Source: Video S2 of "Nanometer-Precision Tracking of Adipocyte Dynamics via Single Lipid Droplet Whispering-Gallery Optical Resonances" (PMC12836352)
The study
The authors isolate mature adipocytes from visceral fat of female FVB/N mice, keep them floating under a porous transwell insert at 37 °C, and use a laser at the edge of the large lipid droplet to excite whispering-gallery resonances, whose spectra report droplet size and cell state.

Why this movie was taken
It is the imaging record for one cell whose spectra were also measured, with a pulsed laser, in the part on cell viability. Wide-field fluorescence, shown in grey. Cells were stained with CellMask Deep Red (plasma membrane) and SYTOX Deep Red (nucleic acid dye that labels nuclei of cells with a compromised membrane). Both are deep-red dyes and probably share this one channel, but the paper does not say so for the movie. No lipolytic agent is mentioned for it. The printed clock runs from 00:00 h to 02:00 h; few distinct time points. No scale bar is visible in the frames supplied; a typical adipocyte lipid droplet is about 60 µm across.

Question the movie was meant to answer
Do the membrane staining, nuclear staining and shape of the adipocyte change over the recording, and if so how?

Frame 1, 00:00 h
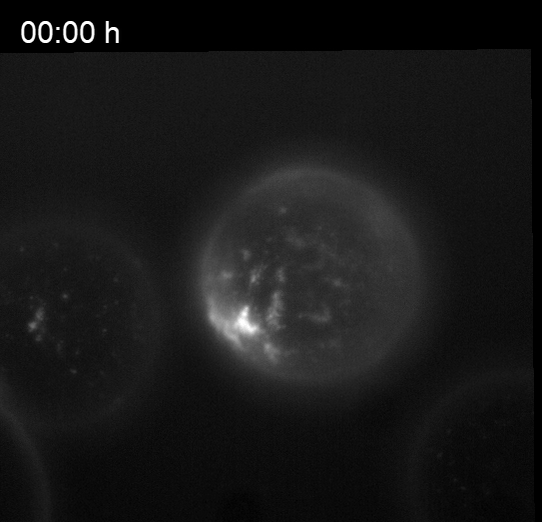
The subject is a mature white adipocyte, a cell built around one huge triglyceride droplet. The droplet squeezes the cytoplasm, mitochondria and nucleus into a thin shell under the plasma membrane, thickest where the nucleus sits. Fat cells normally store triglyceride here and release fatty acids through lipases acting at the droplet surface. Because the droplet fills the cell, it sets the round outline and makes the cell float. Here the recording asks whether that thin living shell stays intact over hours of laser-probed culture: CellMask marks the membrane, while SYTOX should reach DNA only if the membrane becomes leaky.

At the start the central cell is round and taut, with a continuous, faintly stained rim and a dark, dye-poor interior, as expected for an intact droplet. Staining is concentrated in an irregular patch at one edge, with fainter flecks across the surface facing the objective. These are probably CellMask in thicker cytoplasm, membrane folds or endocytosed vesicles; attached membrane fragments are also possible. No compact, smooth-edged oval stands out as a SYTOX-filled nucleus, but the bright patch could hide one if both dyes share this channel. Neighbouring adipocytes are also round, with dimmer rims and scattered puncta, so dye loading or focus differs between cells.

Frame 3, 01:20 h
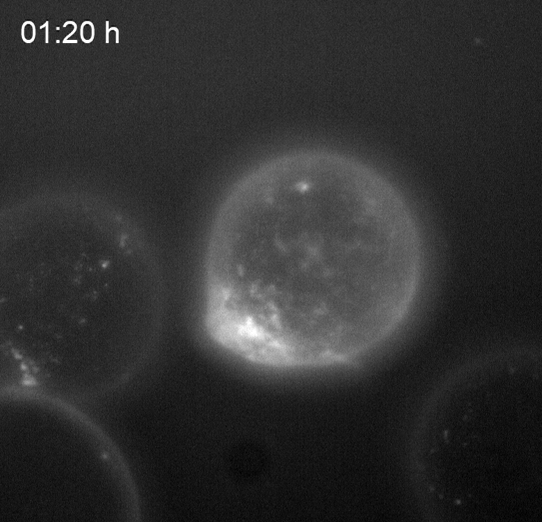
The adipocyte now shows a stained cap of cytoplasm that stands away from the droplet on one side, while its lipid store stays largely in place. The change had begun by 00:40 h, when the edge of the bright patch already bulged slightly beyond the droplet's curve. By 01:20 h it is a blunt shoulder, nearly a fifth of the cell's radius high, with a flattened flank and a small point where the cap ends. The rest of the cell stays round and within a few per cent of its starting width, giving no clear sign of droplet rupture or major lipid loss.

Cytoplasm has probably gathered or swollen there as the cortex weakened, an early sign of injury. But the cell has also rolled: surface flecks moved toward the capped side by roughly 10° in each 40 minutes, and the patch slid from the face to the margin. Part of the shoulder may therefore be an existing cap turning into profile. The patch has spread, its peak falling from about five to three times the rim signal. The rim itself rose only in step with the medium, so its brightening is display scaling rather than dye uptake. No discrete SYTOX-filled nucleus is resolved, so leakage remains unproven. The neighbours stay round and dim, so the change is local to this cell; laser stress is possible but untested here.

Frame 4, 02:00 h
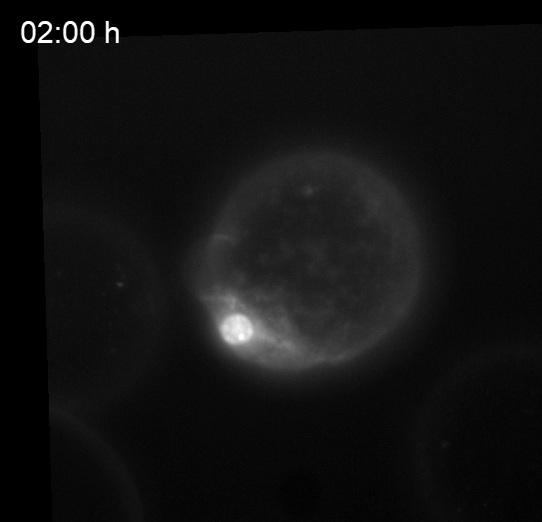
The adipocyte's plasma membrane has become permeable: SYTOX has reached the DNA, and a compact, smooth-edged nucleus, about one sixth of the cell's width, now shines inside the cytoplasmic cap. The barrier therefore failed, at least enough to admit the dye, between 01:20 and 02:00 h. The cap and the surface flecks have barely moved, much less than in the previous intervals, so the nucleus probably did not just rotate into view. This supports reading the earlier shoulder as injured perinuclear cytoplasm.

The nucleus is round and unfragmented, with brighter foci that are probably dense chromatin. That suits necrotic-type lysis better than late apoptotic break-up, but does not settle the route. Beside the cap, on the flank that was straight at 01:20 h, a faint blister has lifted about a quarter of the cell's radius off the droplet's curve. It is probably plasma membrane detaching from a failing cortex. The rim looks dimmer mainly because display scaling follows the nucleus.

The droplet keeps its size and roundness, so the cell can lose viability without releasing its fat. Neighbours show no stained nuclei; laser damage remains possible but unproven.

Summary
The mature adipocyte is a thin living shell around one large triglyceride droplet. The droplet sets the round shape, while the plasma membrane around the shell keeps SYTOX away from DNA. At 00:00 h this cell was round, with a continuous membrane rim, an irregular stained patch at one edge and no recognisable stained nucleus. A bulge at that edge had begun by 00:40 h. By 01:20 h it was a shoulder and small point over a broad, diffusely stained cap, probably gathered or swollen cytoplasm; the cell also rolled, carrying the patch toward the margin. By 02:00 h a compact, round nucleus shone inside the cap, so the membrane had probably become permeable enough for SYTOX to reach DNA. A faint blister, probably detached membrane, stood beside it. The clock continues to 03:20 h: the nucleus stayed stained and in place, and the blister widened, its height rising from about a quarter to over a third of the cell's radius by 02:40 h, then little more. At 03:20 h a stained layer was still visible on the droplet beneath it. The droplet stayed round and within about 3% of its starting size, so barrier loss did not bring visible collapse of the fat store. Neighbouring cells stayed round, with no comparably bright, round nucleus in view; a dim, lens-shaped patch on one neighbour's rim at 03:20 h cannot be identified.

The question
Yes, all three features change, but the movie answers the question only partly. Shape changes first, from round (00:00 h) to slightly bulged (00:40 h) and clearly shouldered (01:20 h), with a blister at 02:00 h that enlarges by 02:40 h. Membrane staining goes from an irregular patch to a broad cap; raw brightness cannot be compared because display scaling changes. Nuclear staining is the clearest change: absent as a distinct object through 01:20 h, obvious from 02:00 to 03:20 h. This indicates lasting loss of viability, assuming SYTOX shares the channel. The 40-minute spacing leaves the moment of failure uncertain, and one probed cell without an unprobed, matched control cannot show whether the laser caused it.

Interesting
1. The cell's outline deforms before its nucleus is visibly stained, by at least one and probably two time points. Local cortical weakening or swelling may precede permeability. The order is fairly clear here, but the cell's roll accounts for some of the early shape change, and slow dye binding could delay nuclear staining. Test: image every minute in three dimensions with an actin label and a fast-binding impermeant dye, in many cells with and without laser.

2. The droplet outlasts the plasma membrane barrier. Its surface coat may be enough to hold it for a while, but the movie does not show the coat; in obese mouse fat, macrophages are found against lipid cores that have lost their cytoplasm [PMC3229589]. I am confident about the persistence, but only up to 03:20 h. Test: follow labelled perilipin, a coat protein, and droplet size for many more hours after SYTOX entry, and measure released glycerol.

3. The stained nucleus is round and still unfragmented 80 minutes after it first appears, with bright foci, probably chromocentres, the dense chromatin well distinguished in mouse nuclei [PMC5819297]. This leans towards necrotic-type death with low-to-moderate confidence; a flattened nucleus seen face-on would also look round. Test: label DNA with a permeant dye from the start, add caspase and annexin V reporters, and try inhibitors of apoptosis and necroptosis.

